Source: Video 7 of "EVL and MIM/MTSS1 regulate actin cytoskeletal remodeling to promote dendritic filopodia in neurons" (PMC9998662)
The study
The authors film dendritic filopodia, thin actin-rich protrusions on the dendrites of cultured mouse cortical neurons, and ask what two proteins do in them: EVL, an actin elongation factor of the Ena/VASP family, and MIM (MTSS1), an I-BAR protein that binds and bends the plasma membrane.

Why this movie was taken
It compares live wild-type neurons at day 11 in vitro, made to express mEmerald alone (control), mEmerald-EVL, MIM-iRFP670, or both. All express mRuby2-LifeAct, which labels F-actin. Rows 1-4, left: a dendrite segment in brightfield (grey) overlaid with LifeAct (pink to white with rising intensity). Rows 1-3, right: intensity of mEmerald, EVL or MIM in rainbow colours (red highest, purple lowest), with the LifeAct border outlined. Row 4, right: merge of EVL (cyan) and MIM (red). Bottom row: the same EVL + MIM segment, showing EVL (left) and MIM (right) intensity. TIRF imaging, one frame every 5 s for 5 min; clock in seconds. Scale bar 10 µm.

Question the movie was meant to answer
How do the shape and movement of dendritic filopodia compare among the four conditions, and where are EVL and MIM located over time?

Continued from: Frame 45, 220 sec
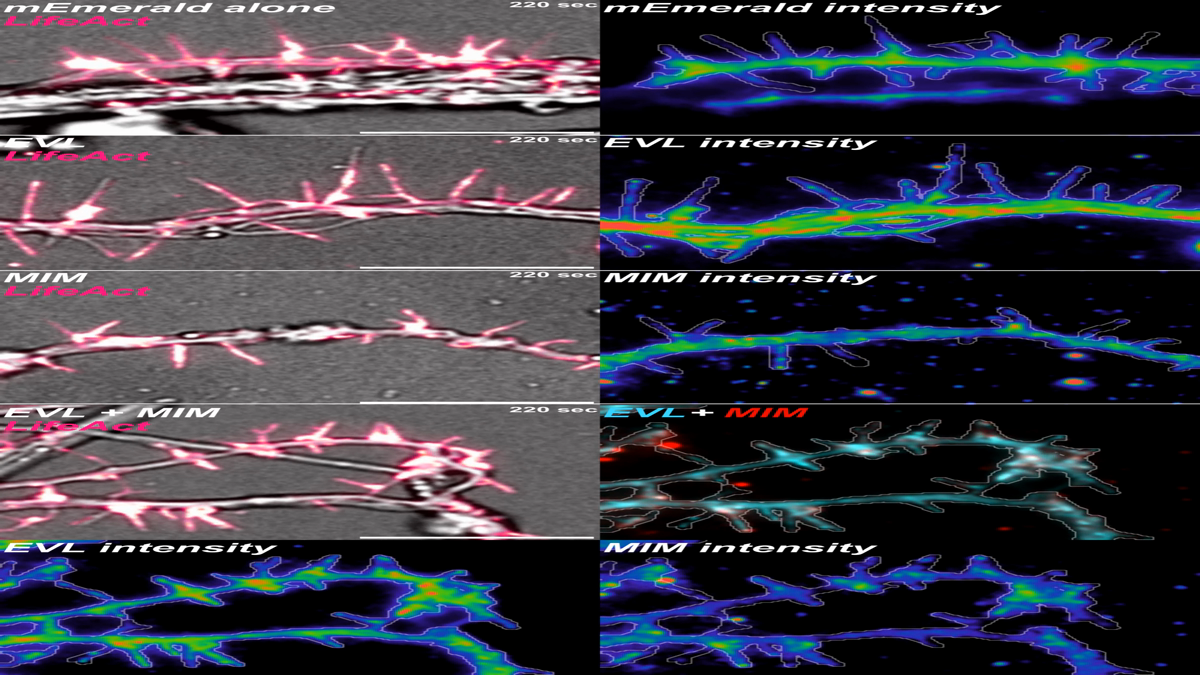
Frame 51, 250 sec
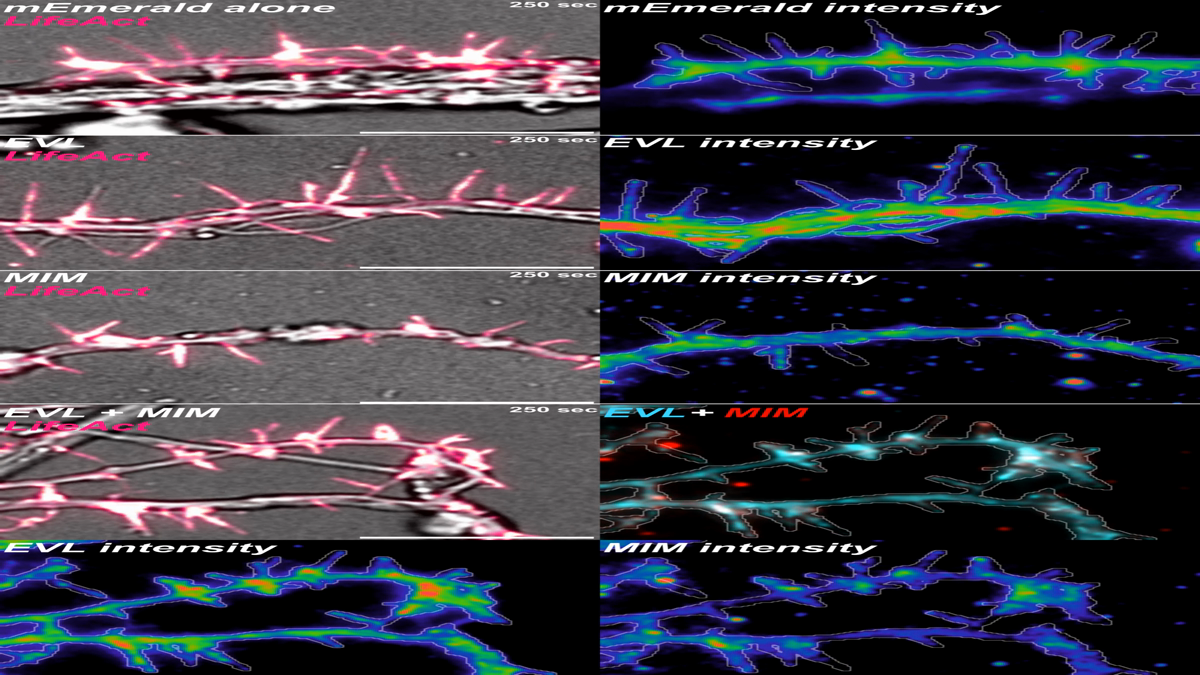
Protrusions are branching and growing from actin-rich bases. On the EVL dendrite, the wedge under the repeatedly kinking filopodium sends out a side spike from about 225 s. Its membrane leads, with a LifeAct-poor end at 240 s, and by 250 s actin fills some 2 µm of it. Meanwhile the wedge thins and the parent filopodium shortens by about 1 µm, so filaments were probably redeployed into the branch as well as disassembled. The MIM stub likewise sprouts a short side arm near its base from about 235 s, after its MIM had recovered, whereas the other MIM protrusion loses its second spike and shrinks to a short stalk.

In the co-expressing neuron, one protrusion on the upper dendrite lengthens into a slender filopodium by about 235 s. EVL and MIM stay concentrated mainly at its LifeAct-bright base, which probably supplies filaments. Nearby, the twin spikes join into a blunt, LifeAct-bright protrusion with more MIM relative to EVL, so actin assembly need not bring both in fixed proportion.

On the control dendrite, the link between the central protrusion and the forked filopodium fills with LifeAct. Free mEmerald rises where the central basal patch enlarges and falls at a patch that shrinks. Local volume alone can thus mimic recruitment, a real caution for EVL and MIM brightening at bases.

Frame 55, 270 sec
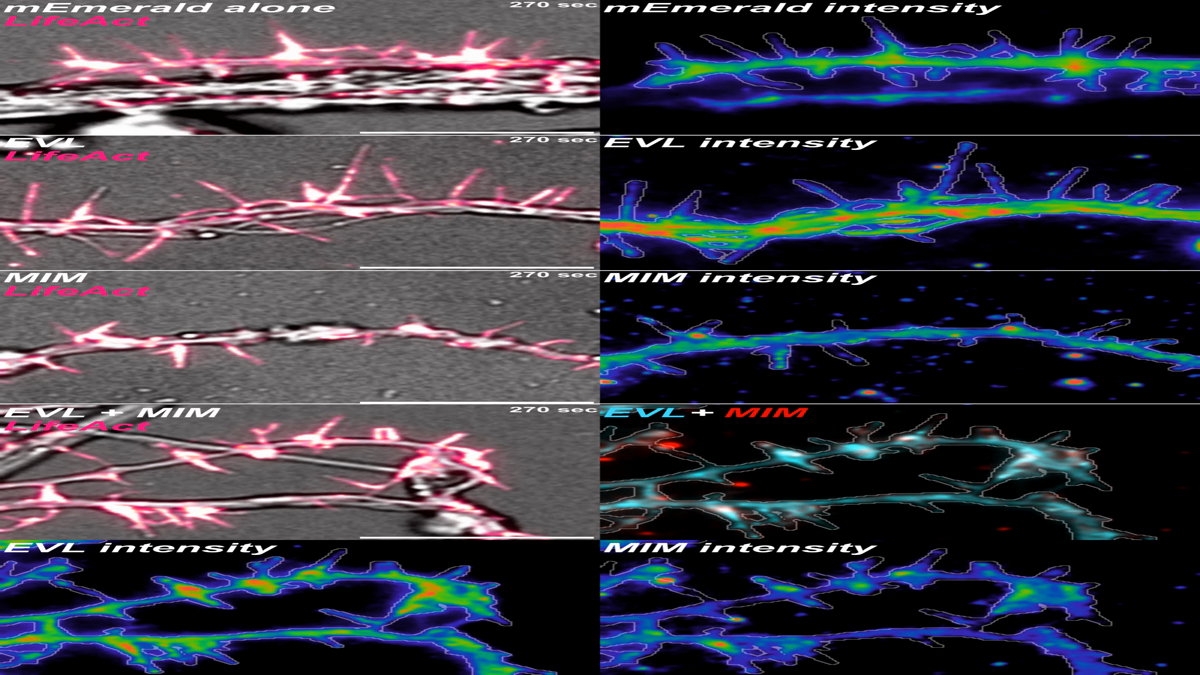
Weakly supported shafts can swing over and recover within seconds. On the EVL dendrite, the repeatedly kinking filopodium stands upright at 255 s, bends sharply over its LifeAct-rich base by 260 s and is upright again by 270 s, while its outer tube remains LifeAct-poor. It is still about 1 µm shorter than at 220 s, so that loss of length was real. Its new side spike, now LifeAct-filled, arches and dips toward the dendrite. Beside the tall central filopodium, the stump left by the earlier collapse forms a hook that condenses into a bright LifeAct patch as EVL rises in it, fitting local actin assembly, though added volume would look similar.

In the co-expressing neuron, thin LifeAct-positive strands now loop across the gap between the tapered protrusion and the neighbouring spike cluster on the lower dendrite, and MIM flares on one of them near 265 s. Branches meeting or folding back are likely; fusion can't be told from overlap. The blunt protrusion on the upper dendrite keeps LifeAct along its edges but little at its centre. EVL falls again at the branch region.

On the MIM dendrite, MIM concentrates at two protrusion bases without visible outgrowth, whereas the stub keeps its side arm without such a hotspot. Local MIM enrichment alone therefore doesn't trigger extension within these seconds.

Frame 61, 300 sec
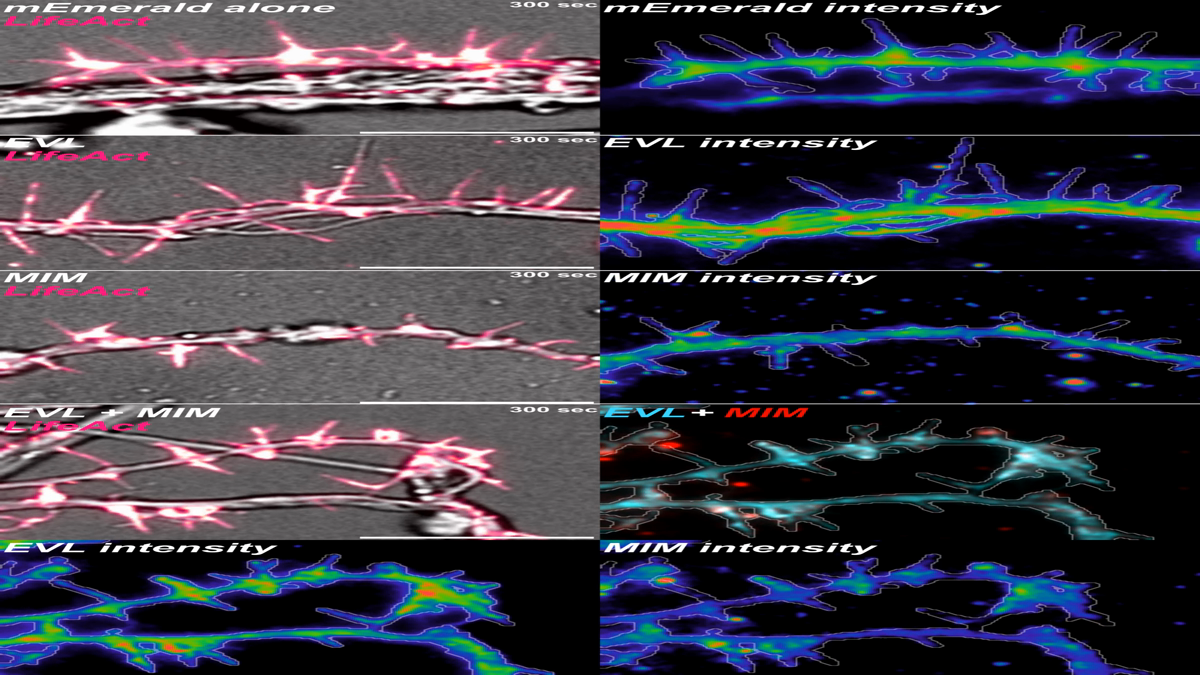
The actin-rich bases stay active as thin branches come and go. In the co-expressing neuron, the strands looping between the tapered protrusion and the spike cluster contract by 300 s into a LifeAct-bright ring at the cluster's base, while two thin spikes still project below. EVL rises around the ring and MIM collects only in small spots near its edge. The strands may be feeding filaments back to the base.

On the upper dendrite, the blunt protrusion shrinks to a compact LifeAct patch still rich in MIM relative to EVL, so MIM enrichment doesn't prevent retraction. The slender filopodium beside it persists as EVL and MIM both fade at its base, so it doesn't need sustained enrichment there over these seconds.

On the EVL dendrite, the side spike retracts by about half while its parent stays upright, so this branch was short-lived; the tall central filopodium keeps its LifeAct-poor end. The MIM stub not only survives but gains a second side arm opposite the first, so it is branching rather than inert. On the control dendrite, mEmerald rises again at the central basal patch, showing that volume can mimic recruitment, and the LifeAct-filled link to the forked filopodium holds. One segment per condition can't establish differences in average motility.

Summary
Dendritic filopodia are membrane tubes held out by actin bundles. Here their actin-rich bases were repeatedly rebuilt while the shafts extended, withdrew, bent, branched or met. Control basal patches grew and shrank, and a thin control tube swept to a forked neighbour by 80-90 s, let go, returned by 135 s and later filled with LifeAct. On the EVL dendrite, a filopodium with a LifeAct-poor outer shaft kinked by 20 s, straightened by 55 s, bent again by 85 s, leaned over at 175-200 s and swung over and back at 255-270 s; its base put out a side spike from 225 s. A central filopodium lengthened until 130 s, folded and collapsed, while its taller neighbour persisted. On the MIM dendrite, one protrusion swung over, lengthened, forked and shrank to a stalk by 250 s; a stub sprouted side arms from 235 s. With both expressed, the longest filopodium withdrew after 20 s, LifeAct loss preceding shortening, and was gone by 71 s. A cluster of thin filopodia merged into a fan by 180 s and split by 220 s beside a MIM-rich tapered protrusion; strands looped between them, then contracted into a ring by 300 s.

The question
The movie answers partly. Control filopodia were mixed in form; most persisted, but some swept and linked. EVL filopodia were long and slender, and some bent, collapsed or branched. MIM filopodia were fewer and mostly short; most kept their place, but one swung and shrank and the stub branched. Co-expressing dendrites bore many protrusions, several short and broad-based, that often changed shape. EVL was strongest in shafts and bases, weaker but detectable toward tips. MIM was patchy, at bases, inside the stub and at some tips. The two repeatedly overlapped at bases and the branch region, with changing ratios. One segment per condition can't establish average differences, and local volume confounds intensity.

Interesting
1. The EVL filopodium repeatedly bent where its outer shaft was LifeAct-poor, and by 210 s stood up again before LifeAct returned, with little change in length. Basal forces or twist in the actin core, known from other cells (PMC8960877), may reorient a weak bundle. Moderately sure of the weak bundle, unsure of the force. Test: label fascin and actin, image in 3D, and perturb myosins.

2. In the co-expressing neuron, the MIM-poor cluster went from spikes to fan to spikes while the MIM-rich protrusion beside it stayed mainly tapered. Branched actin may be sorted into bundles without much MIM. Confident of the shape change, only moderately of the mechanism. Test: image Arp2/3 and fascin, and inhibit Arp2/3 acutely.

3. MIM and EVL varied independently at the branch region, and the MIM stub held its form at low MIM, then branched after its MIM recovered. In other work MIM gathers at initiation sites but Arp2/3-driven actin is needed to push a filopodium out (PMC8468246), so MIM may permit branching rather than drive it. One stub cannot settle this. Test: FRAP with a volume marker and phosphoinositide sensor, comparing an I-BAR mutant.

